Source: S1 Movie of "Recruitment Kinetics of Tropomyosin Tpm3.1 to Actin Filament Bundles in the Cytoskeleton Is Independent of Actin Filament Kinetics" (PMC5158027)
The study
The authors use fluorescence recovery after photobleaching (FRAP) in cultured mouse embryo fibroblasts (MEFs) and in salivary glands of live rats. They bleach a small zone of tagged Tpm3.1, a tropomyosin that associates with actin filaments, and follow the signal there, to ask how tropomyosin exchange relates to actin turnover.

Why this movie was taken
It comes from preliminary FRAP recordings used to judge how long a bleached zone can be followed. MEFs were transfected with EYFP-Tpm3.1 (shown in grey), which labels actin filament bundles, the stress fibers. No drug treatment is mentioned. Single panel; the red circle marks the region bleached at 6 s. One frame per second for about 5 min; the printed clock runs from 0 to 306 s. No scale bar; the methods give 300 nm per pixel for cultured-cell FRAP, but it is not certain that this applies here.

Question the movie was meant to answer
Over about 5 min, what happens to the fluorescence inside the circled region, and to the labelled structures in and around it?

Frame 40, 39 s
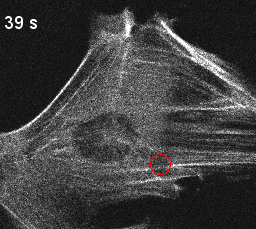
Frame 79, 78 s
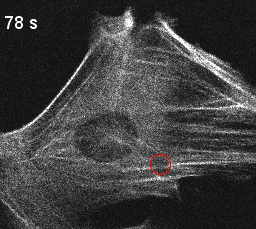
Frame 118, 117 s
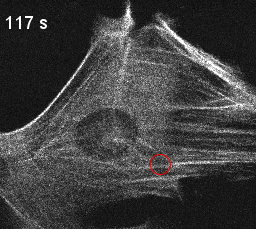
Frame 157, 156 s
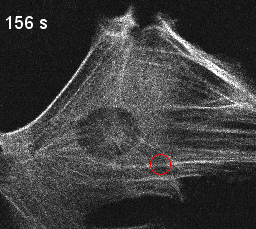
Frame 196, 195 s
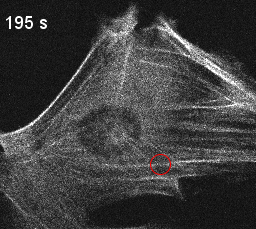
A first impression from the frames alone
The dark Tpm3.1 zone seems to spread along the fiber in both directions while it partly refills. Frames: the bright fiber away from the nucleus ends farther from the circle late than just after the bleach, and the nuclear-side fiber dims from about 78 to 117 s until it nearly matches the segment. The notes treat these as separate events. Inference: both could come from one process. Stress fibers contain filaments of mixed polarity, so filaments carrying slowly exchanging bleached Tpm3.1 could move both ways and widen the dark zone as free Tpm3.1 fills it. If so, a fixed circle would mix exchange with outward transport of bleached protein. Local Tpm3.1 loss, height change or sideways drift could give the same picture.

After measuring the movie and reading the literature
Bleached zone's apparent two-way spreading is not established
In the one bleached fiber of this movie, the stretches on both sides of the dark patch do fade, but one side fades much like an unbleached fiber below it and the other border moves only late, as the cell moves, so two-way transport of bleached tropomyosin is not shown.

Tests that could not be run come first: no second movie, no actin channel, no focal series and no blebbistatin case exist, so neither the cause nor repetition can be tested. Everything below is one bleached fiber in one cell.

The first reader saw the dark Tpm3.1 stretch seem to lengthen both ways while refilling, and proposed bleached protein carried on filaments of mixed polarity. Tracing the fiber removes its sideways drift of 4-6 px. Both flanks then still dim (2 of 2), but a border moves outward in only 1 of 2. On the nuclear side the border stays at 151-153 px while its step falls from 68 to 15 grey levels. On the far side it stays at 167-168 px through 158 s, then sits at 174 px by 242 s.

Nuclear side. The unbleached fiber just below dims along the same stretch, to 0.74 at 242 s against 0.71 for the target, with time courses correlated at 0.93-0.96. The drop beside the border relative to the next stretch is ordinary: 10 of 47 sham pairs on unbleached fibers were as low at 158 s and 18 of 47 at 242 s. Against this, two other nearby fibers keep 0.87 there, the target is the dimmest of 10 traces at 158 and 242 s, and it runs 0.05-0.07 below the fiber below at 117-200 s. Regional dimming is the better reading, not a proven one.

Far side. The excess beside the border is real by the same test: 5 of 47 shams as low at 158 s, 1 of 47 at 242 s. It coincides with rightward shift of the nucleus (5 px) and nuclear-side fiber (3.5 px), inward movement of the right bundle (8-10 px), and rearrangement of the fibers meeting there. It begins before the border jump, and no transport model I ran reaches 0.61. Tissue carriage plus local loss or defocus is my inference.

Two cautions on my own tools: the border fit moved inward on synthetic two-way spread, and once the left flank is divided by the unbleached fiber (0.96), the spread model (0.97) also fits. So two-way transport is unsupported, not excluded.

The authors use this movie to show motion and focus change after 2 min, and their S1 Fig reports no widening over 120 s in 13 and 9 other cells. I looked at Figs 1-5, S1 Fig and Tables S1, S4, S5; none shows two-way spread. Nearest independent work is advection in actin FRAP (PMC9639824). What remains new is at most an unexplained late loss at one border.

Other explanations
Two-way transport on mixed-polarity filaments, about 8%. For: both flanks dim, the right border moves out late, small left excess beside the border. Against: left gradient ordinary among shams; right bundle features move 8-10 px toward the circle; a model with half the deficit left and 10 px travel gives 0.97 (left) and 1.01 (right) against raw 0.71 and 0.61. But those raw values include regional dimming: dividing the left by the unbleached fiber gives about 0.96, which the model (0.97) would also give. So the model does not exclude a left-side contribution; only the right side (0.61, 1 of 47 shams) clearly exceeds it. One-way carriage of the bleached piece with rightward tissue motion, about 30% as a contributor: best model value on the right 0.81 (70% deficit, 10 px), not enough alone. Local unbundling, Tpm3.1 loss or defocus at the right junction, about 50% as a contributor: the 18 px wide transverse sum falls too, 1601 to 1187, so not just sideways splitting. Diffusion, under 5%: S1 Fig against. Acquisition bleaching: rejected (cell body flat). Contributors overlap.

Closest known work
PMC5158027 (source, opened): same movie, same motion and focus caveat, a width test in other cells; does not treat this fiber's flanks. PMC9639824 (opened, passages): Saito et al. 2022, nearest independent work; advection shifts the bleached part of actin stress fibers and distorts fixed-region FRAP over more than 900 s; differs in protein (actin), cell (A7r5) and a single velocity. PMC9561149 (opened, passages): caldesmon and NM-IIA FRAP; no zone spreading in passages read. Left as new: at most the unexplained late loss at one border of one fiber.

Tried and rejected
Sigmoid border fits as sole test: failed the synthetic spread control. Raw comparison of the spread model with the left flank: unfair, since the raw value includes regional dimming; withdrawn as an exclusion. Axial tracking at x=195-215: mostly below 0.7 correlation after 60 s, not used. Acquisition bleaching, duplicate frames. Pure sideways splitting. My earlier statement that the unbleached fiber settles the nuclear side: narrowed, because 2 of the 3 nearest fibers dim less there.

